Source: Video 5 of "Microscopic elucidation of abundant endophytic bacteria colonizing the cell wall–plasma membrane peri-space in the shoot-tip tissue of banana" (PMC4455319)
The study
The authors stain fresh, unfixed, hand-cut sections (about 50–100 µm) of inner leaf sheaths from banana shoot tips and image them live, to test whether and where bacteria reside in the tissue.

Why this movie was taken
It is a confocal z-stack, so successive frames are different depths, not times. Tissue is cv. Grand Naine, ×63 objective, to a depth of 50 µm; the file was converted with ImageJ. The single grey-scale channel is taken to be SYTO 9 (488 nm excitation), a green nucleic-acid dye from a Live/Dead bacterial kit, used here to label live bacteria. No separate wall, membrane or plant-organelle marker is described for this movie. One panel; the black side bars are padding and the late text is a copyright mark. Plane spacing, direction through the section and scale bar are not given.

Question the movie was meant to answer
Where does SYTO 9 signal lie within the tissue, and how does its distribution vary with depth?

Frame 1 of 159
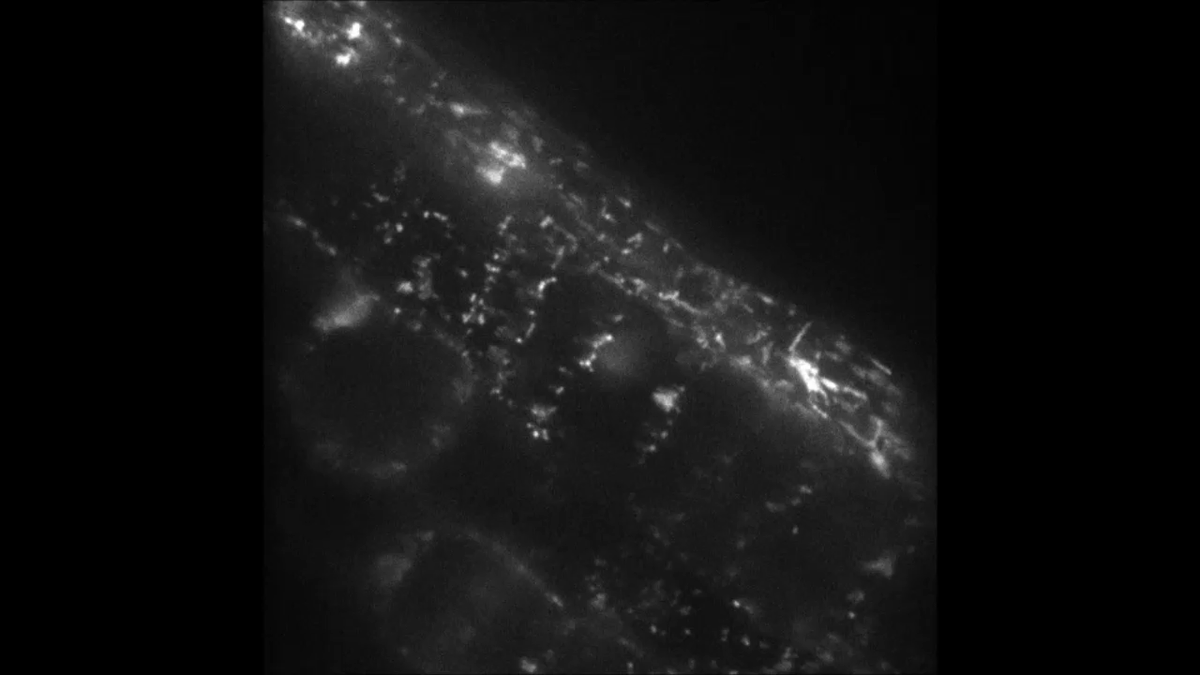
Young banana leaf sheaths are built from thin-walled cells, in which a large central vacuole typically presses a thin layer of cytoplasm, with its nucleus, plastids and mitochondria, against the wall; air spaces run between many of the cells. Bacteria could live on the surface, in those spaces, in walls or inside cells. SYTO 9 enters cells and fluoresces on binding nucleic acid, so it can mark bacteria, but also plant nuclei, cytoplasmic RNA and organelle DNA. The stack asks where these sources lie as the focus moves through the section.

In this first plane, the labelled bodies are densest in a band along the tissue margin, probably a surface cell layer or its peripheral cytoplasm, where dots, short rods and longer, sometimes branched threads crowd together. Deeper in, beaded rows of dots may follow cell edges or cytoplasmic strands, while rounded, dim interiors ringed by weak signal fit vacuolated cells. A few broader, hazy patches could be nuclei or out-of-focus material. The dots and rods are of a plausible shape for bacteria, but mitochondria and plastids can look much the same, and the branching threads suit mitochondria or clumped cells equally. Without a wall or membrane marker, this plane cannot place them inside or outside the cells.

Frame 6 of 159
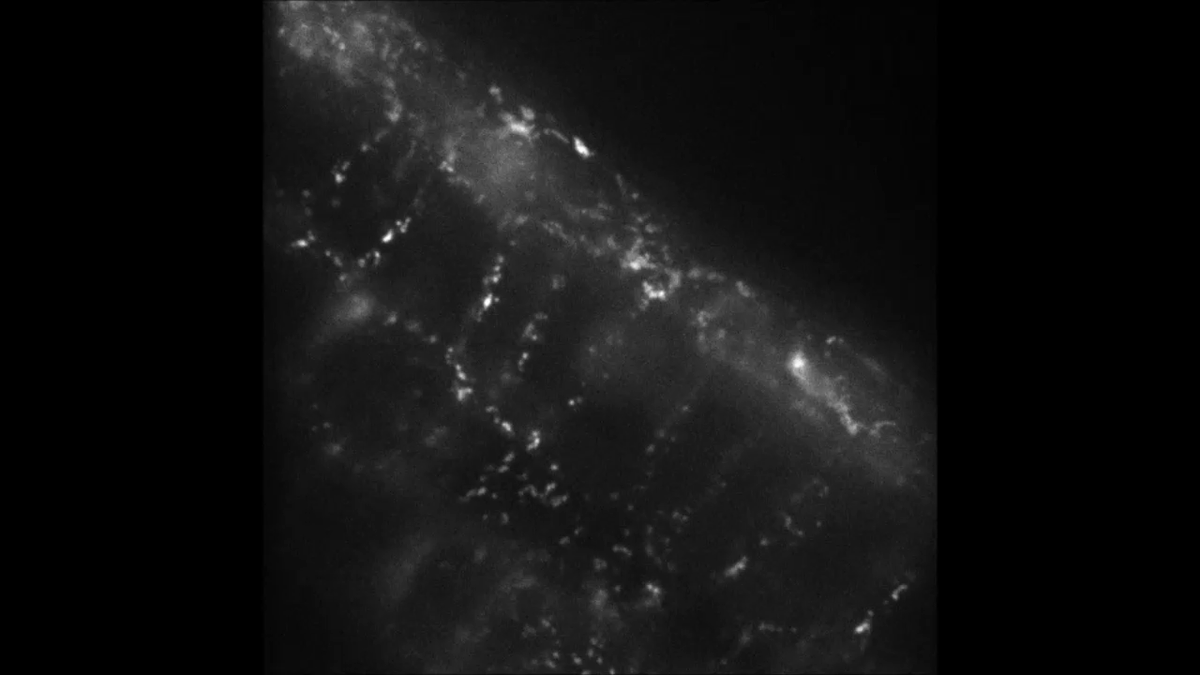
At this depth the subsurface cells appear as sectioned boxes: single-file rows of SYTO 9 dots trace U-shaped and long, roughly parallel outlines running inward from the margin, around dark interiors. This is what a large vacuole would produce if it confines the labelled bodies to a thin layer beside the wall. The first plane probably grazed some of these cells, showing that layer face-on as scattered dots, whereas this one cuts it edge-on. That strengthens the earlier reading that the beaded rows follow cell edges.

In the surface layer, the dense mesh of rods and threads has thinned to dots along its outer and inner edges, with a diffuse glow between them that could be cytoplasmic RNA, a nucleus or out-of-focus signal. The labelled bodies therefore look peripheral here too. Mitochondria or plastids in cortical cytoplasm would give this pattern, but so would bacteria in the wall, in the intercellular space or just inside the wall. Because the tissue is live, some bodies may also have moved between planes.

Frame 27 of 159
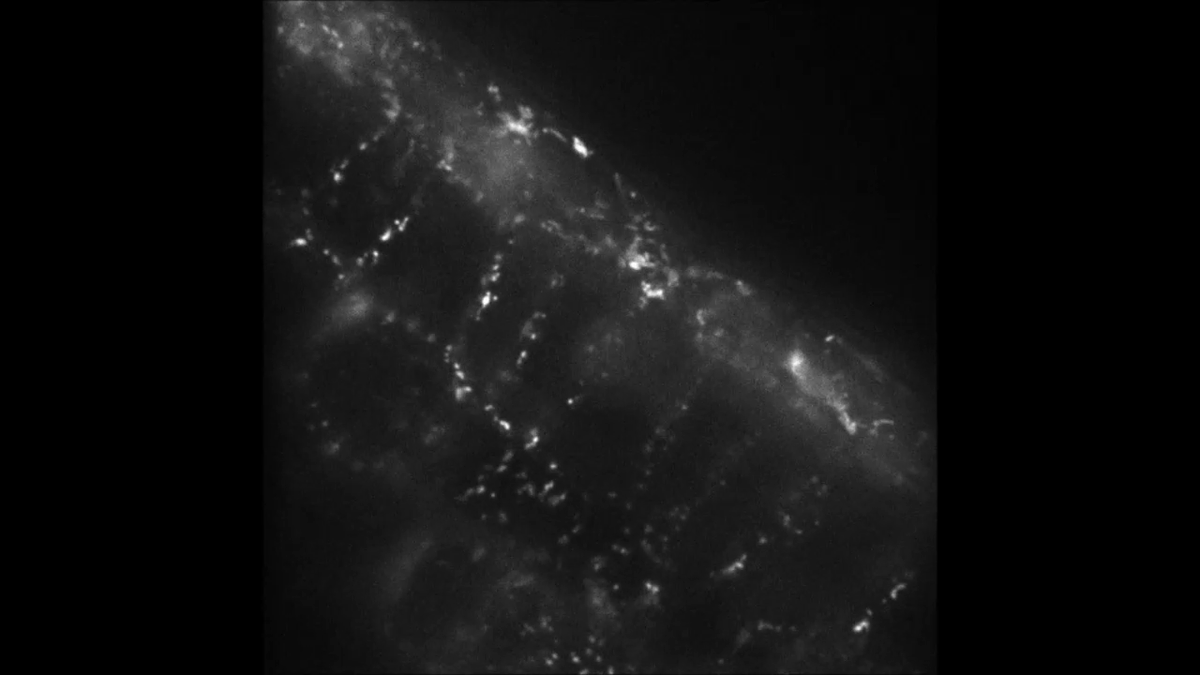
After a jump to another level, the focus now steps through the tissue in one direction: from frame 10 each plane closely resembles the next, and by frame 27 the sweep has reached about the level seen at frame 6. On the way, SYTO 9 bodies line the same cell edges at several depths, as expected of a thin layer coating upright side walls rather than isolated strings. Where the inner cells meet, a straight, single-file row opens into a scattered patch, probably because the layer there is cut obliquely. One rounded inner cell begins with dots and a small loop spread across its face, then shows only a dim rim around a dark interior. The focus has probably passed from one end of its peripheral layer into the vacuole behind it.

Nearly every bright dot and surface clump from frame 6 is found again in place, although no plane repeats that view exactly. The bodies therefore probably moved little between the two views, which weakens my earlier suggestion of movement; how long separated them is not stated. Wall-anchored or trapped bacteria and slow cortical organelles both remain possible.

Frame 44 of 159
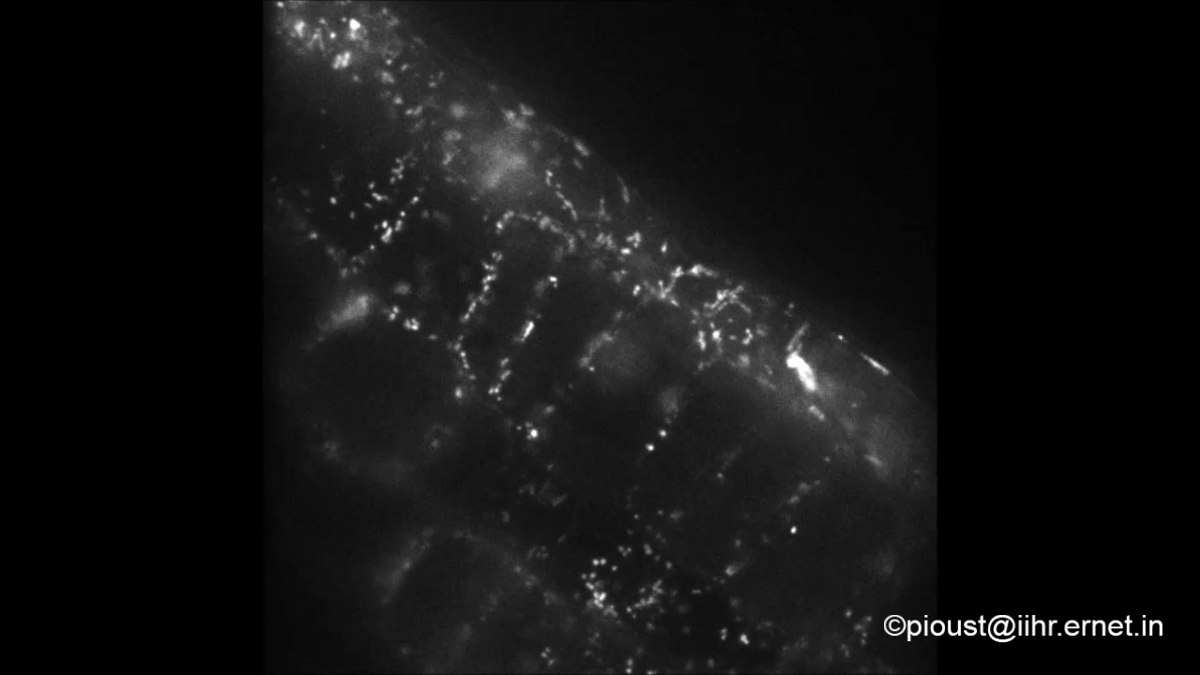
As the focus shifts steadily through the tissue, the subsurface cells keep their parallel rows of SYTO 9 bodies in nearly the same places, as upright side walls lined by a thin layer would. Elsewhere the layer tilts: in the cell nearest the upper margin, one row spreads into scattered dots, while one patch at the inner junctions fades and another sharpens farther inward.

In the surface layer, a compact clump resolves into a branched, beaded thread, beside a loose ring of dots and short rods around a dimmer centre. The ring could be cytoplasm around a vacuole or nucleus, or bodies spread over a cell face. A rounded glow in a subsurface cell gains dots along one side, and the glow in the surface cell persists; both are probably nuclei, given their size and the dye's affinity for DNA. Dots beside a nucleus would favour an intracellular position, but would suit mitochondria or plastids as well as bacteria.

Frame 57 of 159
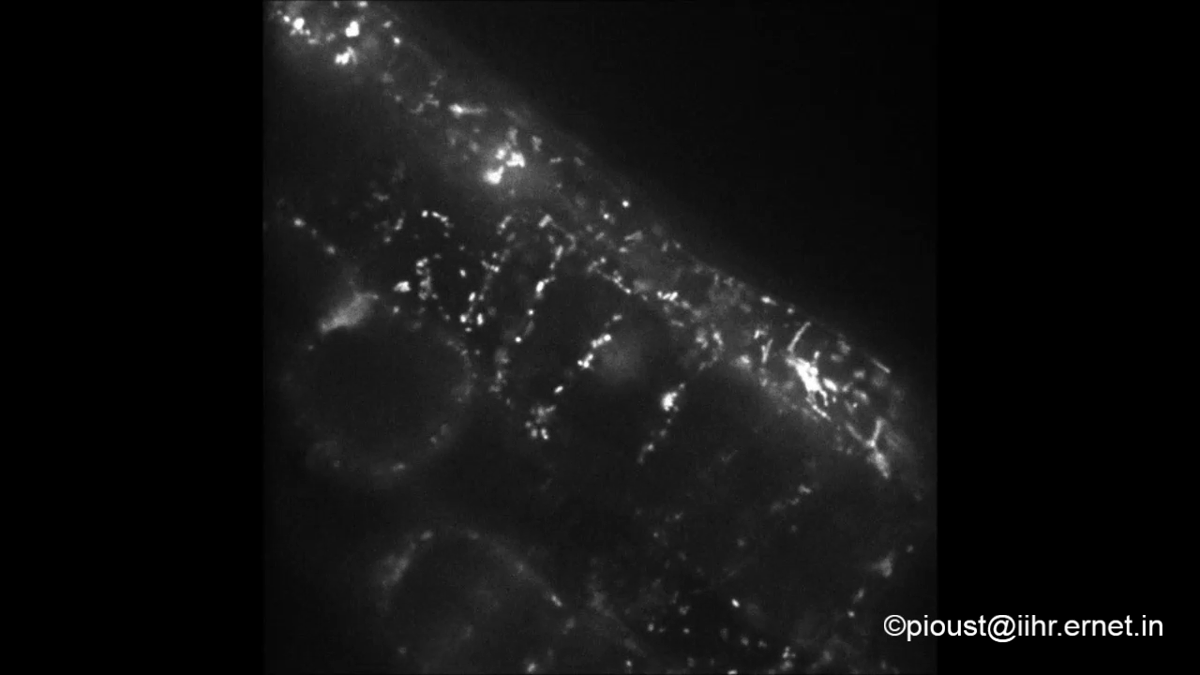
The surface cells carry SYTO 9 bodies at several depths, and this plane exposes a new set. The hazy glow in the upper surface cell sharpens into a tight group of clumps, so my nuclear reading there now looks weak: much of it was probably out-of-focus light from this group, although a nucleus behind it remains possible. The glow in the subsurface cell stays smooth and rounded while the dots along its side brighten, which still suits a nucleus pressed near a wall.

Farther along the margin, the compact bright body opens into short rods and a Y-shaped thread appears nearby, as the earlier branched thread and ring fade. Clustered plastids, branching mitochondria or aggregated bacteria could all look like this.

Deeper in, side-wall rows persist with different dots in focus, a small cell near the upper margin gains an arched outline, and the inner-junction patch largely disappears. Labelling therefore remains peripheral, around dark, probably vacuolar interiors.

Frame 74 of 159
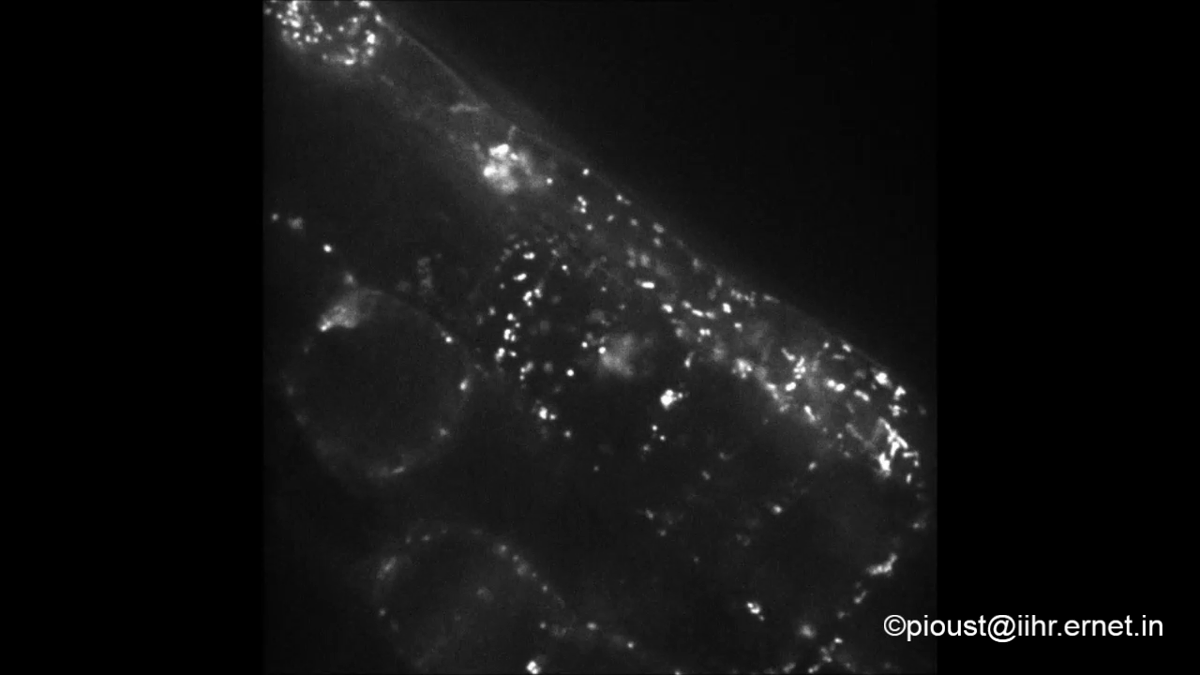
The focus appears to be reaching the ends of some subsurface cells, where their thin peripheral layer curves across the plane. The row of SYTO 9 bodies beside the probable nucleus holds at first, then breaks into separate dots, while its neighbour becomes a loop with dots scattered inside. A cortical layer seen face-on would look like this, although bacteria on a wall face would too. The nuclear glow persists and strengthens, now with dots at its edge.

In the surface layer, the compact body gives way to separate short rods, and the Y-shaped thread becomes part of an angular cluster near the margin. In the upper surface cell, clumps now sit around a rounded glow, so I doubted a nucleus there too readily; plastids gathered around one would fit, as would bacteria. The group at the upper end opens into many dots around a dim centre. A faint, continuous outer edge without dots is probably the outer wall or cuticle, suggesting that most bodies lie beneath it.

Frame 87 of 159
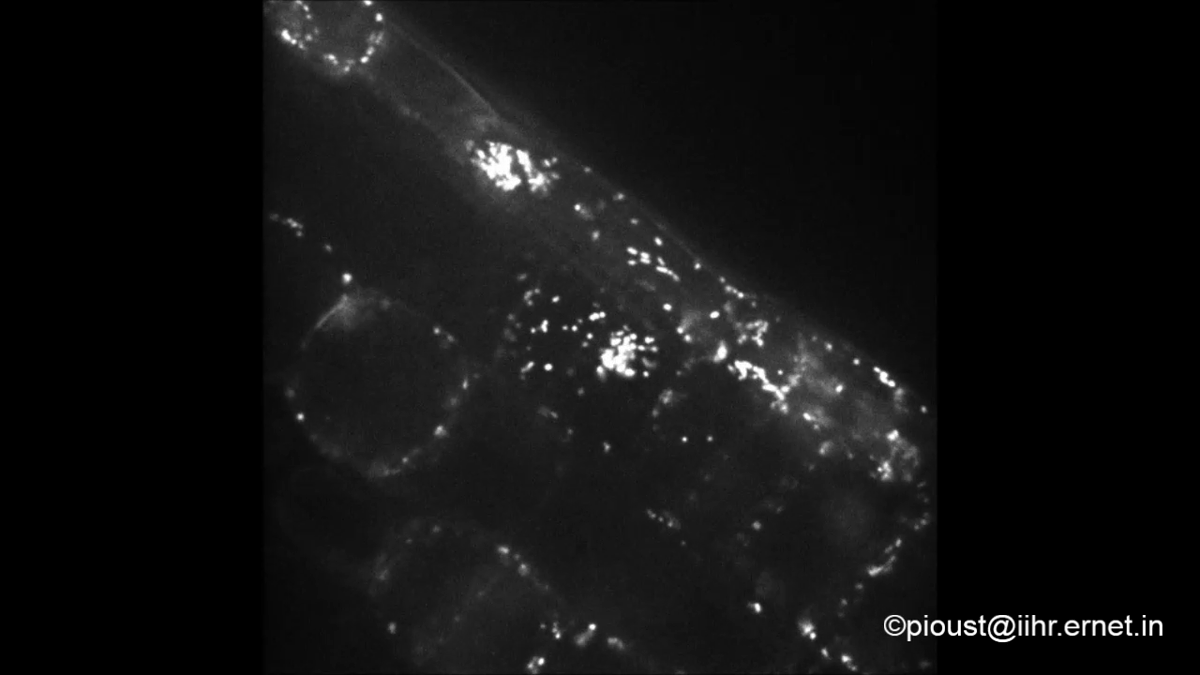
The smooth glow in the subsurface cell resolves into a compact group of SYTO 9 dots, much as the glow in the upper surface cell did, so it was probably largely out-of-focus light from these bodies and my nuclear reading there now looks weaker. Each cell shows one such roughly rounded cluster, which has become crisp and densely packed in both. In many plant cells, plastids gather around the nucleus, and their DNA would bind the dye; that fits this repeated arrangement, but so would bacterial aggregates, and a nucleus is not resolved here.

Elsewhere, the upper-end cell changes from dots across its face to a ring around a dim interior, as when focus passes from its peripheral layer into its vacuole. The subsurface loop thins to scattered dots, which suits a nearby cell end. In the surface layer, a zigzag chain of bodies sharpens while the angular cluster fades. The rounded inner cell keeps its beaded rim, so peripheral labelling persists there.

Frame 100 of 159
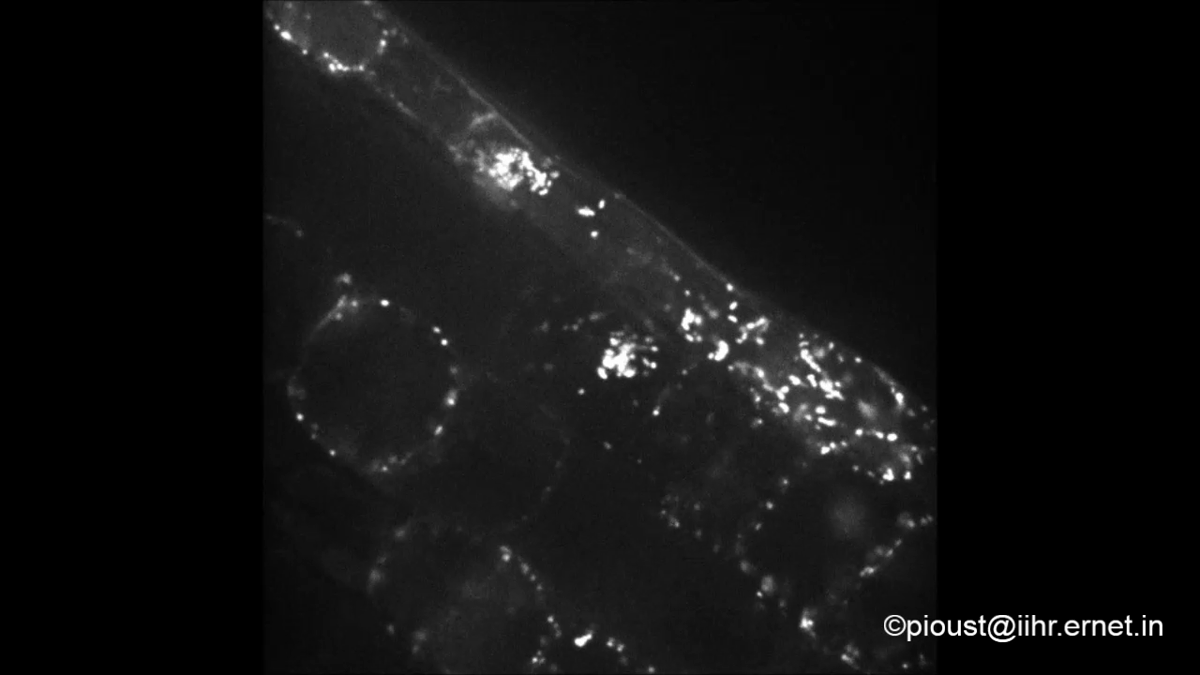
The focus is leaving the subsurface cell through one end: after its side-wall rows gave way to dots scattered across its face, those SYTO 9 dots now fade while the compact cluster stays bright. The cluster therefore lies a little farther along the sweep than most of the face-on layer, probably against or near the end wall, as plastids heaped around a nucleus could, or a bacterial aggregate. Its counterpart in the upper surface cell starts to break into small bodies around darker gaps, with no nucleus resolved between them. Beside it, a faint strand crossing toward the outer edge is probably an end wall or a cytoplasmic strand.

Farther along the surface layer, the hazy glow resolves into many short rods and the zigzag chain loosens into separate bodies, so that haze was largely out-of-focus bodies. The rounded inner cell is now a cleaner beaded ring. Near the margin, another inner cell gains a dotted outline around a soft, round glow; a nucleus is possible, but two similar glows resolved into clusters, so I would hold off.

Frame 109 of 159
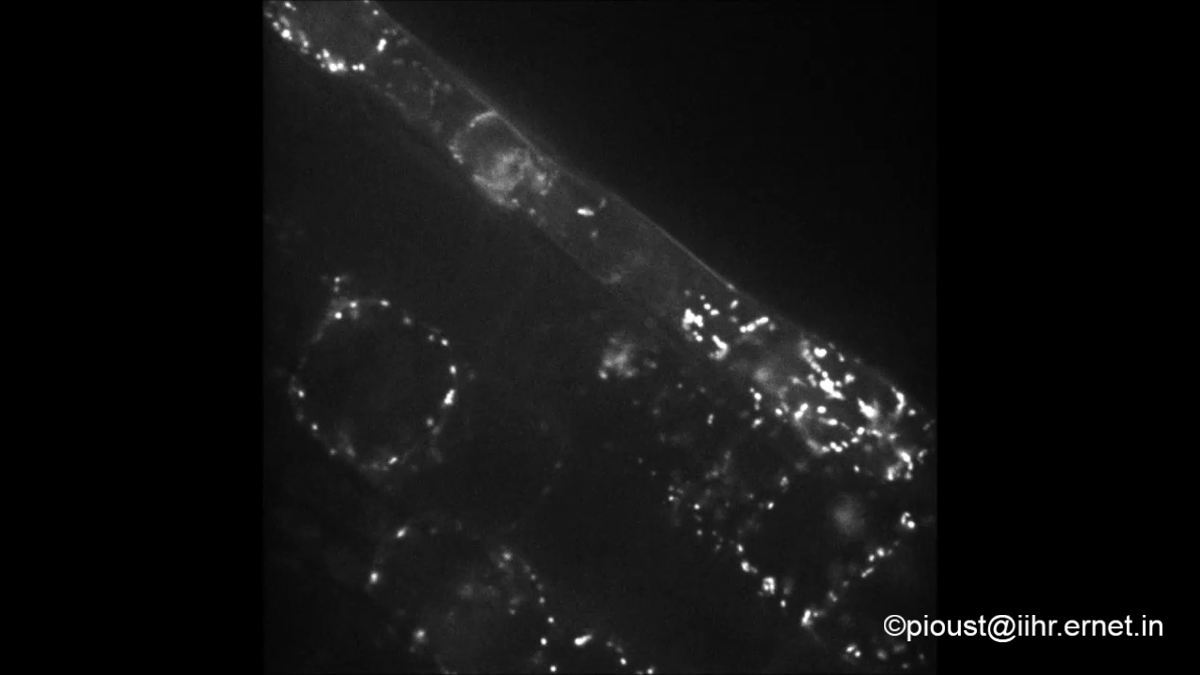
The focus is passing out of both compact clusters, which shows that each is a heap of limited depth. The subsurface cluster blurs to a haze with a few dots left, while its counterpart in the upper surface cell dims to a soft glow with darker gaps. Plastids heaped around a nucleus or a bacterial aggregate would still fit, as no nucleus is resolved in either.

The strand I took for an end wall or cytoplasmic strand now joins a curved, dotted rim around that glow, so it is more likely the peripheral layer rounding a cell end. The next stretch of surface layer, which carried many SYTO 9 bodies until about frame 100, now shows few between faint boundaries. Its labelled face has gone out of focus, so the contrast with its crowded neighbour is at least partly one of depth. Farther along, crowded rods thin into curved rows around darker interiors.

The inner cell near the margin gains a crisper beaded rim, with dots scattered beside it, perhaps a neighbour's peripheral layer met face-on. Its central glow stays smooth, so a nucleus remains possible.

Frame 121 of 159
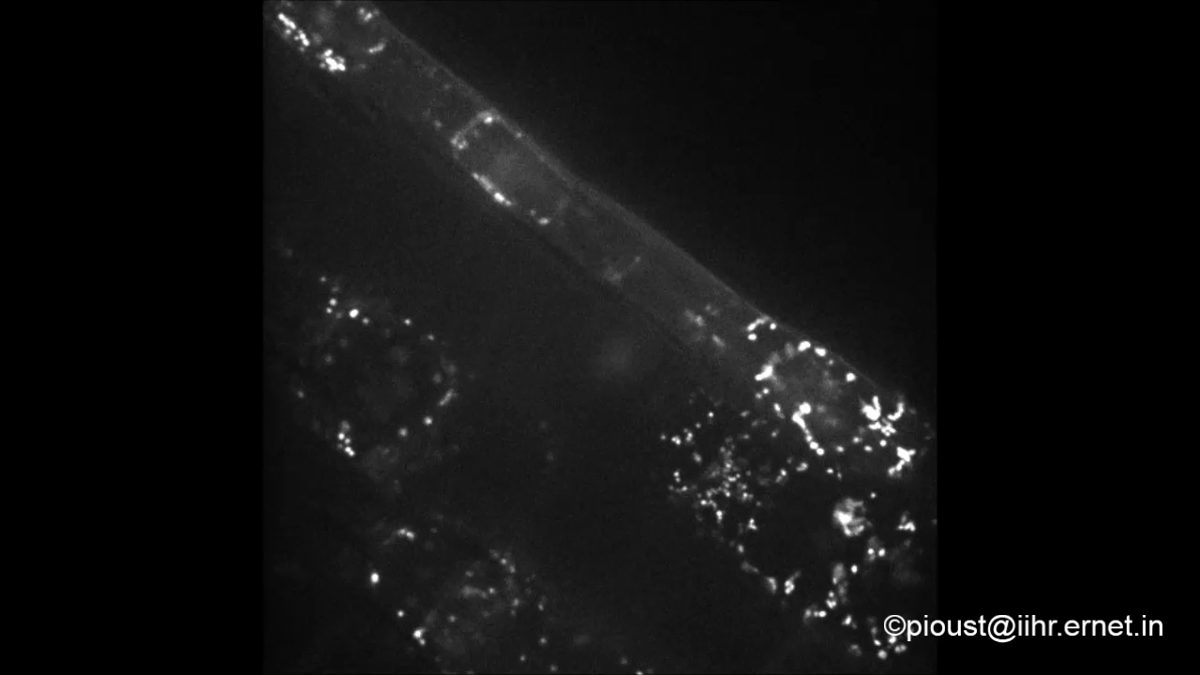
Each cell is cut at a different level of its peripheral layer. Next to the inner cell near the margin, the faint dots sharpen into a dense patch of small, separate SYTO 9 bodies, as expected if a neighbour's layer is met face-on. The rounded inner cell goes the other way: its beaded rim breaks up as hazy spots appear across it, so its end wall is probably close.

The smooth glow in the inner cell near the margin resolves into a lumpy cluster with darker gaps, weakening my nuclear reading there. It is the third such cluster, now that the subsurface one has faded to haze. One heap per cell suits plastids around a nucleus better than chance bacterial aggregates, but does not prove it.

The upper surface cell, past its cluster, is a box with dots along its edges, and crowded rods farther along open into a ring around a dim centre. Those surface bodies look thicker than the inner dots mainly because many reach the display's brightest level. The unsaturated ones are nearly the same width, though somewhat longer, so thickness gives no reason to call them a different kind.

